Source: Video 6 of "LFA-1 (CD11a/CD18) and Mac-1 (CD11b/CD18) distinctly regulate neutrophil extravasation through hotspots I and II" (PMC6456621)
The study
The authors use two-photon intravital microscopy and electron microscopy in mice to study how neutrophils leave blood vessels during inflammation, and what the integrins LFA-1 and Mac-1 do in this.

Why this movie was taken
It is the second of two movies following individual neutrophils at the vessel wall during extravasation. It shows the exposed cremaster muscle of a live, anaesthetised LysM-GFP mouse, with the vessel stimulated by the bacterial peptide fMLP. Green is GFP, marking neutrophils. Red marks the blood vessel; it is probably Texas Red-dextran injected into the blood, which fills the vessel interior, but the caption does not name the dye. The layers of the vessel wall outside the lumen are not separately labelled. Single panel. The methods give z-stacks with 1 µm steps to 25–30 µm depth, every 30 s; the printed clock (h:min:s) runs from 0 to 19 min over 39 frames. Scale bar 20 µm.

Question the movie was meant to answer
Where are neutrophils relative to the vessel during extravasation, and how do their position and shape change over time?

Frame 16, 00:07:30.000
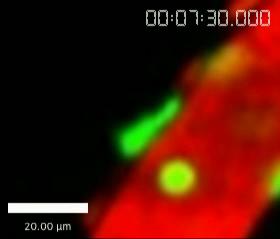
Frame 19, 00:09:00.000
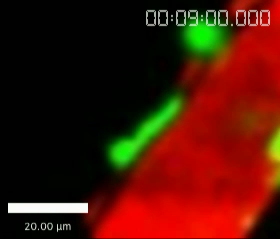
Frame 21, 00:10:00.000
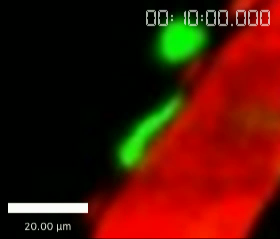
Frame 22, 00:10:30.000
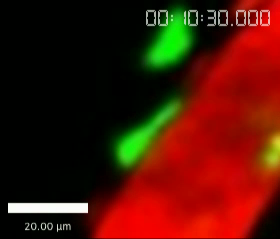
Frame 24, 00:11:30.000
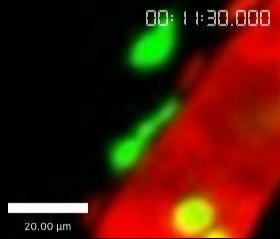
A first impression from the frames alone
The extravascular neutrophil is often compact or recoiling when a luminal neutrophil presses on the other side of the same wall. Seen: the first cell rounds and draws back at 06:30 with a luminal neutrophil against its body. It recoils about 8 µm at 12:00, in the same frame that another lands beside it. It is rounded and shortened at 15:30-16:00 with a third in contact, then is a long club again at 17:00, one frame after that cell leaves. Its longest uninterrupted stretch (about 23 µm, 08:30-11:30) falls when no luminal neutrophil is seen beside its body. The notes treat the landings and the shape changes as separate events. Inference: the two may be coupled through the endothelium. A luminal cell could load or signal through the wall, or a compact cell underneath could bulge the endothelium and catch passing cells. Against it: the cell was also compact at 02:30-03:30 and 13:00 without a luminal cell against its body, was still long at 01:00 and 05:30 with one nearby, and had begun rounding by 15:00.

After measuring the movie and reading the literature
Wall neutrophil sometimes compact beside luminal neutrophils
In one 19-minute mouse movie, a single neutrophil held in the vessel wall shortened sharply as another neutrophil landed on the blood side of the wall in two of four landings, but four of its six sharp shortenings happened with no landing, so a link between the cells is not shown.

The tests this idea most needs cannot be run here: the endothelium is unlabelled, the z-stacks are not supplied, frames are 30 s apart and only one wall cell can be measured. The test that could be run on length over the whole movie came out against it (p=0.37).

A neutrophil that appears to lie in the vessel wall keeps its upper tip roughly in place while its lower body extends and draws back. The first reader saw that it was often compact when another neutrophil pressed on the blood side of the same wall.

Some coincidences are real. Luminal cells touch its body in three episodes, 06:30, 12:00-12:30 and 15:30-16:30, and another meets its end at 05:30. At 06:30 it shortens by 3 µm and re-extends in the next frame. At 12:00 its free end withdraws 7.7 µm within one interval. In contact frames it is less elongated (aspect ratio 2.2 against 3.2) and wider, at the smallest p the series allows, and this mostly survives dropping any one episode (p=0.03-0.09). A pasted luminal cell does not reproduce it.

The counts limit the claim. Two of four contact onsets bring a marked shortening, but four of six marked shortenings have no contact onset (p=0.135). Three of eight short frames are contact frames. The shortest lengths, about 12 µm at 02:30-03:30, have no luminal cell against the body. The end contact causes no shortening. The cell is still compact at 13:00 after the second visitor has gone, and was already rounded before the third came. When the third leaves, length does not recover (17.4 to 17.3 µm); the cell only thins. Outward bulging and free-end position show no effect over the whole movie. Stricter thresholds give smaller p values, but they were chosen after seeing the data.

The likeliest account is ordinary: a tethered wall neutrophil probing back and forth, as the paper describes, while luminal cells pass. Its lengths fall within the range the paper plots for extravasating cells. A push or signal through the endothelium is not excluded, but no cause was tested. Even contact is uncertain, because luminal cells retain dye signal, suggesting overlap in depth.

Five other movies gave no usable wall cell. The paper shows this cell in three stills, none with a luminal cell against it. The nearest coupling idea I opened concerns early neutrophils helping later ones adhere in vitro. I found no report of the proposed link, and one cell in one movie does not establish it.

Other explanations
(1) Luminal cell makes the wall cell recoil (pressure or signal through endothelium), about 8%. For: -3.2 and -6.6 µm at onsets 14 and 25. Against: +0.4 at 12 and -1.0 at 32; no consistent relaxation at offset; no bulge effect (p=0.23-0.29). Order inside a 30 s interval is unknown.
(2) Compact wall cell or hotspot catches passing cells, about 7%. For: compaction precedes the third contact by 3.5 min; early cells promote adhesion of later ones in vitro. Against: no luminal cell held in compact frames 6-8 or 27-31; no inward bulge seen beyond the 1-2 µm edge noise; endothelium unlabelled.
(3) Depth or projection effect, about 10%: luminal cells may lie at another depth and overlap may exaggerate width. For: they keep red signal (mean 147-175) instead of excluding dye; frames 33-34 look partly merged; width responds more than length. Against: paste test shows almost no effect; the free-end retraction at 12:00 is unmistakable. This weakens 'contact' more than 'recoil'.

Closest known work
Nearest: PMC6456621 (source, opened): same cell, same cyclic lengthening; it does not relate shape to luminal neighbours. Next: PMC10407253 (opened, passages): a first wave of neutrophils makes endothelium adhesive so a second wave adheres nearby; shares one cell affecting another via endothelium, but in vitro, through filopodia, and cells were not followed after diapedesis. PMC10431918 (opened, passages): delayed uropod detachment and elongation in vivo, relieved by a CD31 agonist; explains tethered stretching with no neighbour. PMC6303217 (opened, passages): sub-endothelial crawling dependent on CXCL1; no luminal neighbours. PMC2250804 (opened, passages): endothelial domes over adherent neutrophils; bears on the bulge idea only. Search openings only: PMC8437435, PMC8167051, PMC3448630, PMC9672103. What would be left as new: only the timing match between luminal contact and wall-cell compaction, in one cell.

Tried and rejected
Automatic contact flags at frames 1, 6, 7: edge fringes, dropped. First outer-side measurement clipped the free end at -5 µm, understating frames 18-24; length and front results discarded and redone in a check. Detrending by a 9-frame median gave no significant effect on the clipped data (p=0.07-0.80). Whole-frame registration returned exactly zero and was not trusted. Video 5's upper-wall cell was inspected but its neighbours cannot be separated. Glow artefact tested by pasting a luminal cell: not supported. Event test came out against a strong link at the 1.9 µm threshold (p=0.135).

